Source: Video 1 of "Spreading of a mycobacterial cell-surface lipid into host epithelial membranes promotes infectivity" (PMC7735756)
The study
The authors strip the outer lipids from Mycobacterium marinum, a natural fish pathogen, and recoat the bacteria with lipids that include a chemically tagged form of the virulence lipid PDIM. They then infect living zebrafish larvae and follow where the tagged lipid is.

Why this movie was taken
It is part of the first visualisation of the tagged lipid in a live host. About 100 bacteria were injected into the hindbrain ventricle, an epithelium-lined cavity, and filmed 3 h after infection. Green is DIBO-488 attached to azido-DIM, the tagged PDIM; blue is a fluorescent protein made inside the bacteria. No host-cell marker is mentioned for this movie. Left: fluorescence over a transmitted-light image; right: the same field, fluorescence only, with a grid. The caption calls it real-time; frame interval, total duration, scale and grid spacing are not given, and no clock is printed.

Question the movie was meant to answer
Where is the labelled lipid relative to the bacteria and host cells, and does its distribution change over time?

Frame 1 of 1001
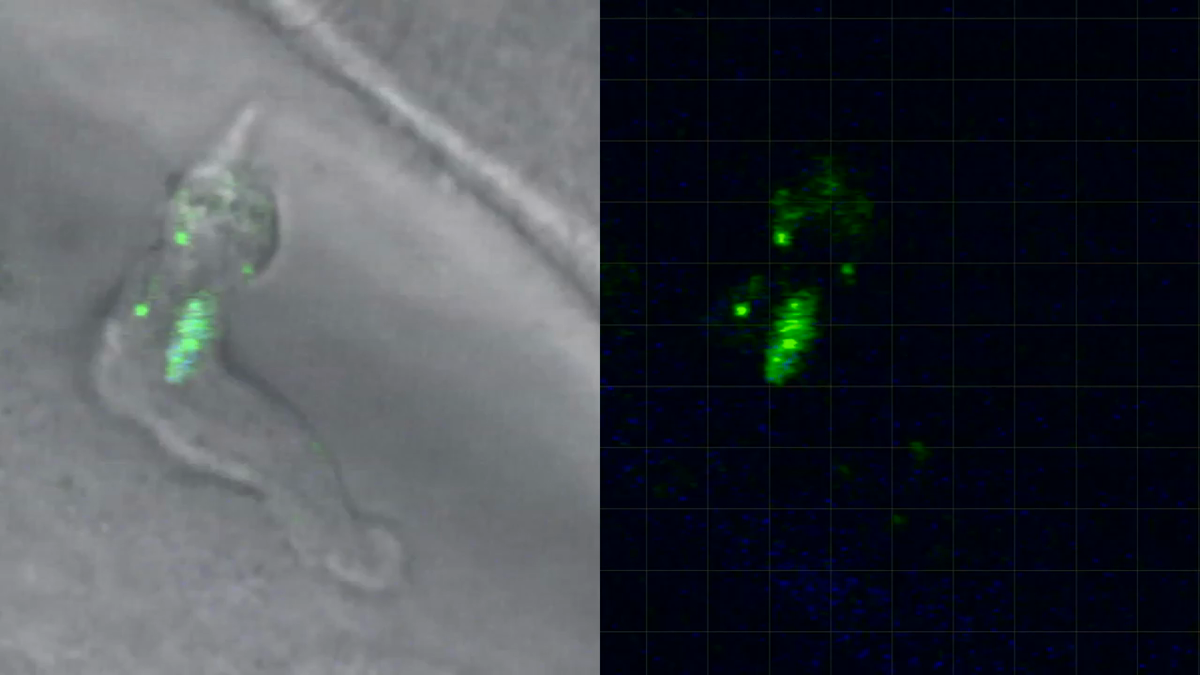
A phagocyte, probably a macrophage judging by its shape and setting since no host marker is shown, lies stretched out in the hindbrain ventricle and appears to have taken up *M. marinum*. Macrophages patrol this cavity, engulf bacteria into phagosomes and normally direct them toward lysosomes. PDIM sits in the outer mycobacterial membrane without covalent attachment, so it could in principle leave the bacterium. Other work shows that it helps mycobacteria escape microbicidal macrophages, partly by masking ligands for Toll-like receptors. The tagged azido-DIM tests whether the lipid stays on the bacteria or passes to the host.

At 3 h, most azido-DIM is concentrated in an elongated body within the cell outline, where patches of bacterial protein signal mark a bacterium or tight clump; its serrated edges probably reflect movement during scanning. The lipid is not confined there. Discrete spots and a fainter, mesh-like signal occupy the cell's rounded, vesicle-rich end, with no clear bacterial signal. Some lipid has therefore probably already moved into host vesicles or membranes, although dim bacteria, shed debris or autofluorescence could contribute. The long body and thin process at one end suggest a motile or probing cell, but one frame cannot show movement or spreading.

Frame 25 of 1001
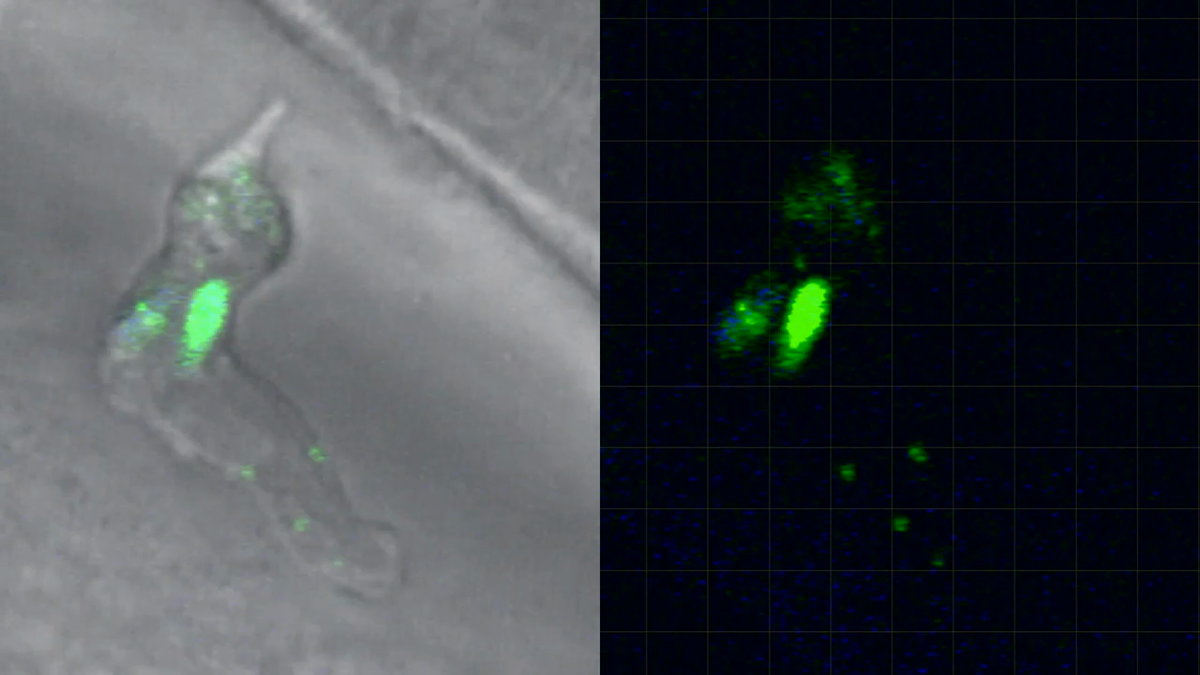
The phagocyte is reshaping around at least two lipid-coated bacteria or clumps. Its rounded end leans over, the waist below it narrows and the thin process swings and broadens at its base, as expected of a live cell remodelling its actin cortex.

Beside the original bacterial body, a second patch now carries both bacterial protein signal and azido-DIM. The lone lipid spot noted there earlier may therefore have been associated with a bacterium. The first body brightens strongly, but bacteria cannot make more tagged lipid. Spots in the rounded end fade as others sharpen along the far arm, so the cell and its cargo have probably shifted relative to the focal plane.

The arm spots were already faintly present in nearly the same places, so they are not newly delivered lipid. Several lie at or near the cell margin without clear bacterial signal, which strengthens the case for azido-DIM in host membrane or peripheral vesicles, though shed fragments remain possible.

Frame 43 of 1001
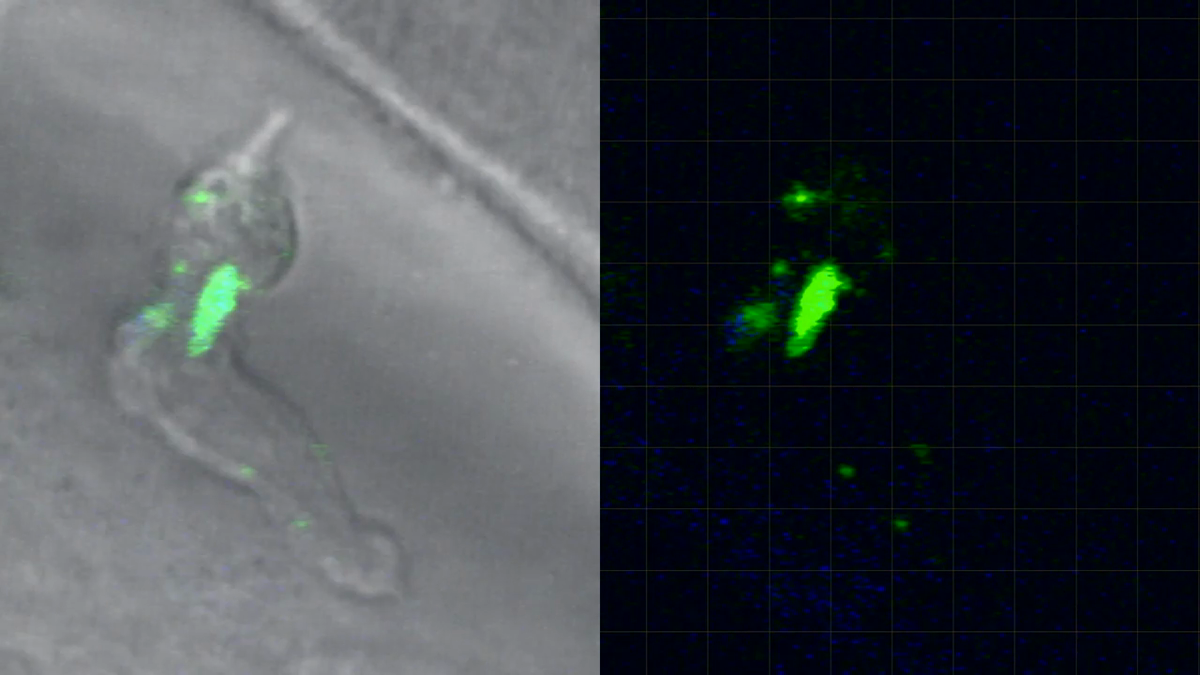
The phagocyte holds its two bacterial cargos at different depths, and small shifts in cell or focus probably bring each into view in turn. The second body brightens into a clear rod-like shape while the first dims, then the pattern reverses. Lipid cannot be handed over and returned with both bodies keeping their places, so this is not transfer. The cell outline changes little, but its edges look crisper by the end, which also favours a change in optical section.

In the second body, bacterial protein signal extends along one side and beyond the brightest azido-DIM. The lipid coat may be uneven, although movement between channel scans could offset the two signals.

In the rounded end, the diffuse mesh fades as a bright spot emerges near the margin, with smaller spots by the waist. These lack clear bacterial signal and probably mark lipid-bearing host vesicles or membrane patches at another depth. The arm spots flicker but barely move, so no net spreading of azido-DIM is evident.

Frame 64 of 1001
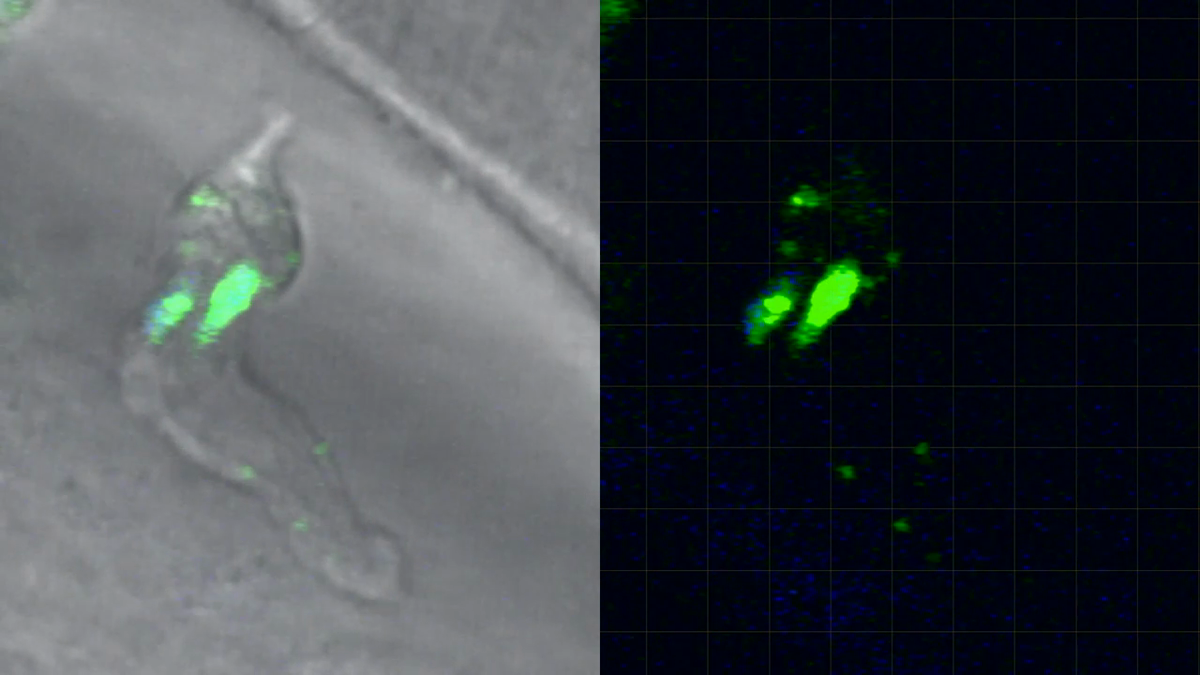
The phagocyte shifts its body and both bacterial cargos together while its far arm stays put, perhaps because the arm is anchored. The two bodies move slightly toward the rounded end and tilt the same way, consistent with cortical and cytoplasmic movement carrying bacteria held inside one cell. The second body gradually sharpens while the first stays bright, so both now lie near the same focal plane; the gain again need not mean lipid transfer.

In the second body, bacterial protein signal runs its length but stays weighted toward the outer side as the azido-DIM core brightens. The first body's two signals overlap closely at the same moments, so a fixed channel misalignment is unlikely. An uneven coat, or lipid concentrated beside the bacterium, fits better, although very bright lipid signal masks bacterial signal beneath it and exaggerates the gap.

The waist spot shifts with the cell body, whereas the arm spots keep their places on the stationary arm. This supports azido-DIM being attached to the host cell, with no net spreading. Another azido-DIM-positive object, possibly a second phagocyte, is entering the field well away from this cell.

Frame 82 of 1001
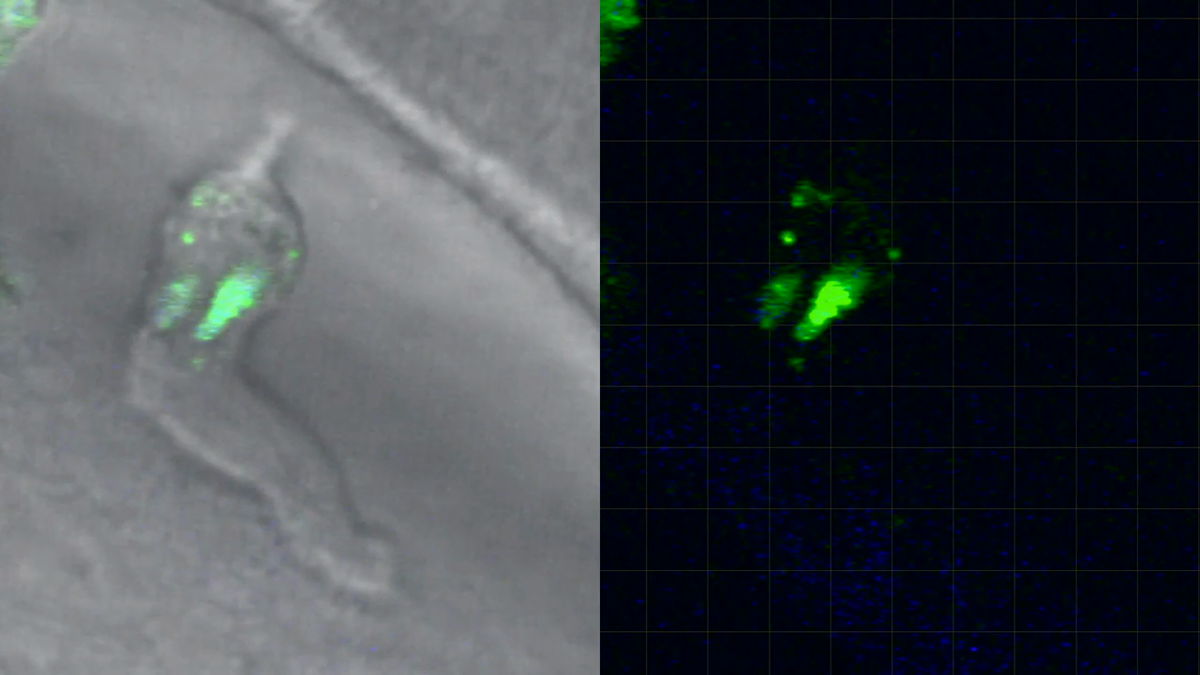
The phagocyte's labelled lipid is spread through its depth, and a change in cell height or focus now brings a different layer into view. All the arm spots fade together while a blurred patch near the rounded end's margin sharpens into a compact spot and another spot appears just below the bacteria. Photobleaching would not sharpen some spots while dimming others, and the arm spots do not travel toward the body, so this is probably neither lipid loss nor retrieval. The spots in the rounded end lack clear bacterial signal, consistent with azido-DIM in host vesicles or membrane patches.

The second bacterial body loses its bright lipid core but keeps faint bacterial signal, so its lipid and bacterium may lie at slightly different depths. It also moves slightly toward the rounded end, where the cell body looks broader and its vesicles clearer, suggesting modest reshaping while the arm holds its place. The neighbouring azido-DIM-positive object extends further into view, still separate from this cell.

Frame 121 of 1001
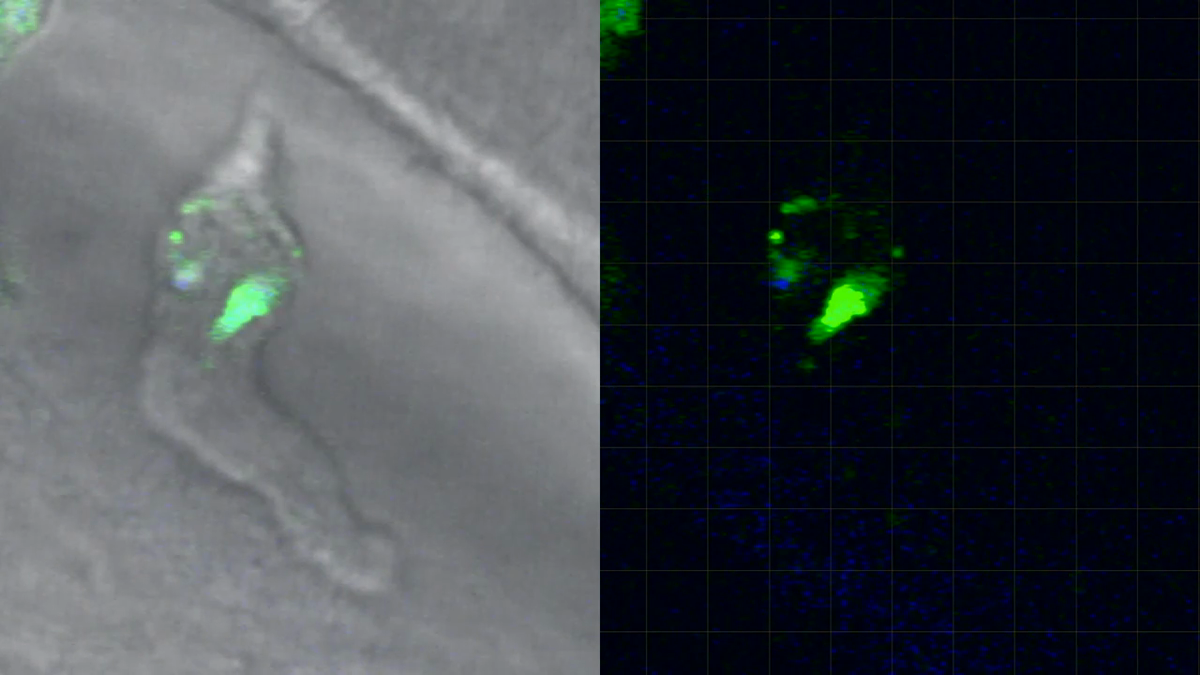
The phagocyte is rearranging its interior, and its two bacterial cargos now move independently. The second body is carried further toward the rounded end and shortens from a rod into a compact patch, while the first stays bright, turns slightly and shifts the other way across the cell. The gap between them widens steadily, so they are probably in separate phagosomes or loosely held clumps. The shortening probably reflects a rod tipping end-on or partly leaving focus, rather than a bacterium breaking down.

As the second body shortens, its bacterial protein signal gathers at the outer, lower edge, with azido-DIM mostly beside and above it. This persistent offset fits uneven coating or lipid in adjoining host membrane, though motion between channel scans could contribute.

The thin process swings upright and broadens at its base, and lipid spots along the rounded margin shift with the remodelling cell end. The far arm holds its place; its spots return only faintly, giving no clear evidence of further lipid spreading.

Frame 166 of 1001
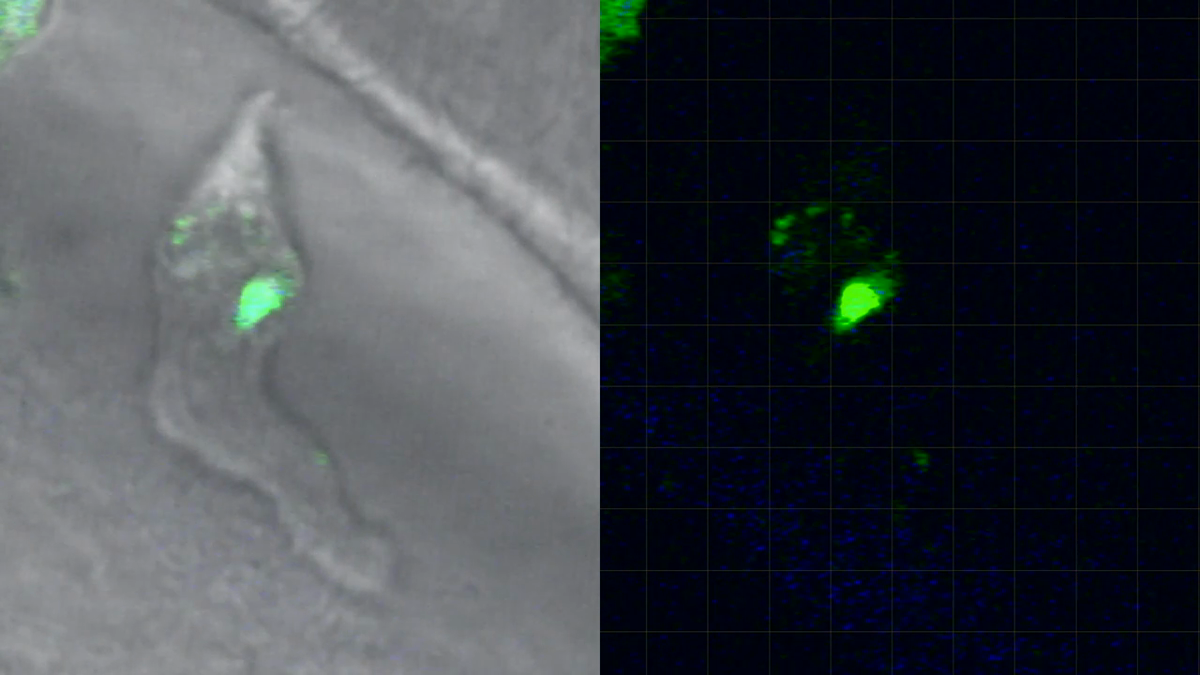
The phagocyte extends its leading or trailing tip: the thin process widens at its base until the rounded end becomes a smooth cone, probably because cortical actin and cytoplasm are pushing into it. The contents redistribute too. The first bacterial body shortens from its lower end into a compact mass against the cell margin, probably by tilting, since its azido-DIM core stays intense.

The second body loses bacterial protein and lipid signal together, mostly early in the interval, so it has probably left the focal plane. Digestion or lipid transfer alone would not readily explain both losses at this pace.

In the rounded end, the bright marginal spot dims and becomes one of a curved row of smaller spots, with others appearing deeper inside. They lack clear bacterial signal, supporting azido-DIM in several host vesicles or membrane patches. One faint arm spot appears to creep steadily away from the body along the margin while the arm holds still. If it is a single spot, some labelled lipid is mobile within the host cell, unlike the static arm spots noted earlier.

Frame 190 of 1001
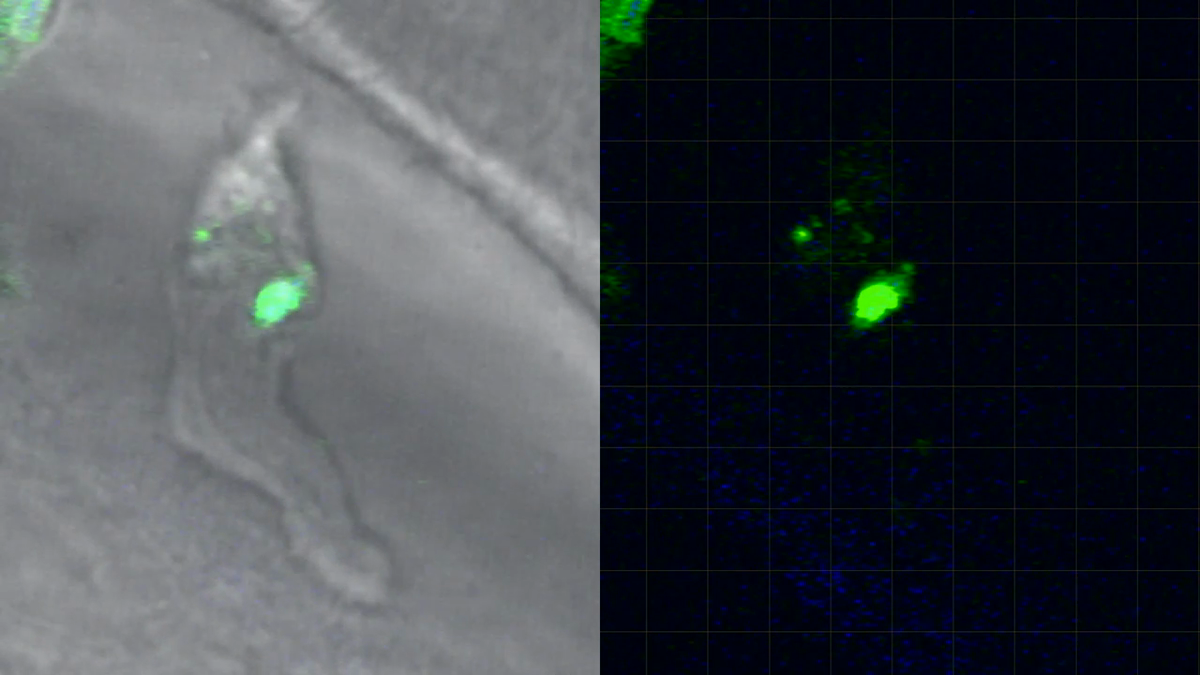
The phagocyte's vesicle-rich end narrows and swings sideways, mostly in the later part of the interval, while the far end of the arm holds its place and rounds slightly. The cell's cortex is probably contracting on one side against that anchored arm. The terminal process bends over into a thin, crooked tip, so the earlier widening has not become a sustained protrusion.

The first bacterial body rides along with the cell and becomes a little more compact, with intense azido-DIM around its bacterial signal. Its upper edge closes up to a small lipid spot that has sat on that margin as a separate spot since early in the movie, and the two then travel together. The spot is therefore more likely lipid in a host vesicle or membrane patch that the bacterium has been carried against than a fragment it has just shed. The second body remains out of view.

Two neighbouring marginal spots draw into one as the margin moves inward, through vesicle fusion, overlap or one leaving focus. The fading arm spot now lies slightly nearer the body, which weakens my earlier suggestion of outward lipid movement; it probably shifts with the cell.

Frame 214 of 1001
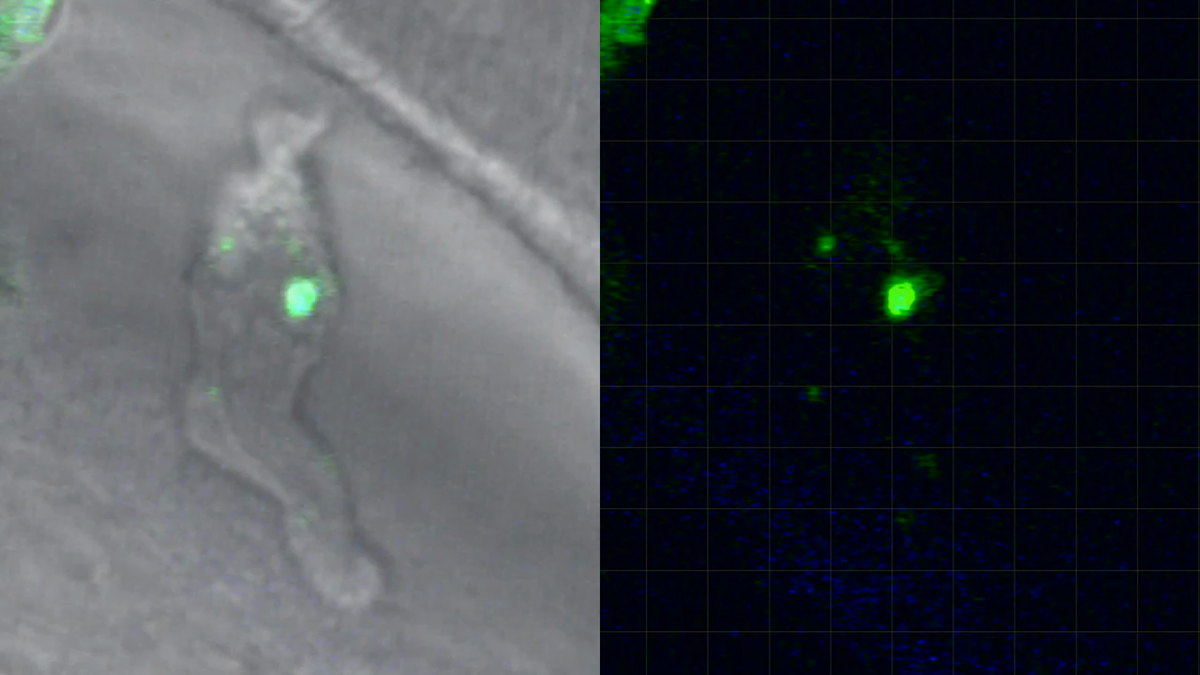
The phagocyte flares its crooked tip into a broad, forked protrusion, probably a new actin-driven ruffle probing the cavity fluid. The vesicle-rich end behind it keeps narrowing and straightens, while the arm's far end holds roughly in place, so the cell is changing shape without clearly crawling. The bacterial body is drawn across with the cell and gradually turns from an oblique oval into a more upright, compact one; with azido-DIM still intense, tilting is likelier than lipid loss. The lipid spot beside its upper edge fades as the body turns, probably by leaving focus.

Azido-DIM spots reappear along the arm, probably through refocusing. One near the margin brightens, then creeps steadily toward the body, while a spot on the opposite side lies slightly farther out than before. These opposed shifts revive the idea that some lipid moves within or on the host cell, in vesicles or carried by cortical flow, although local deformation or focus could mimic such short movements. Neither spot carries clear bacterial signal.

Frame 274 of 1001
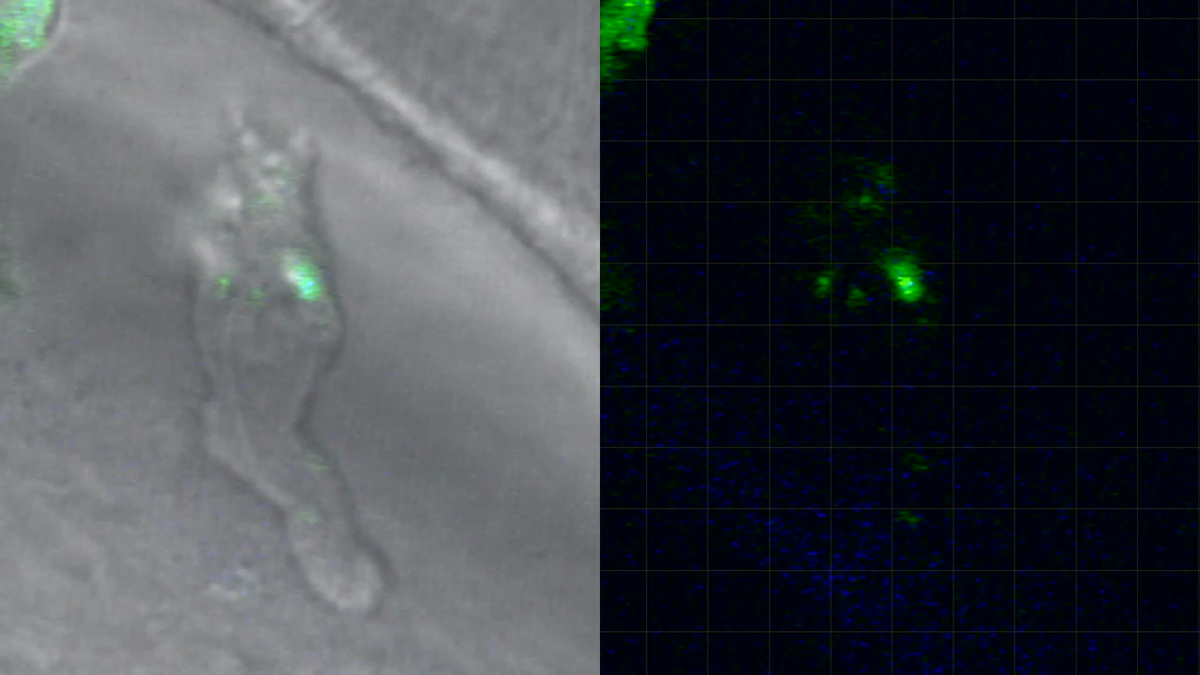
The phagocyte appears to be transporting labelled lipid through its body. The azido-DIM spot that had begun creeping from the arm side keeps going, leaving the margin and moving steadily up and inward until it lies beside the bacterial body. Meanwhile the marginal spot in the vesicle-rich end drifts the opposite way, so the two converge. The two lower arm spots barely move, and the spot travels much farther than the nearby outline shifts, so focus or whole-cell deformation no longer explains it well. With no clear bacterial signal, it is probably a lipid-bearing endosome hauled inward along microtubules by dynein, although cortical flow could contribute.

The forked protrusion breaks up into finger-like projections, and the adjacent margin bulges outward, consistent with continued actin-driven ruffling. The bacterial body tilts and lengthens; its azido-DIM dims and trails toward the tip, while bacterial signal stays mostly at the lower end. Reorientation is likelier than lipid shedding. In the vesicle-rich end the mesh returns, probably through refocusing, and a faint but persistent patch of bacterial signal now lies within it, near the tip. That is the opposite side of the cell from where the second body was lost, so it may be a third bacterium, though a displaced second body remains possible.

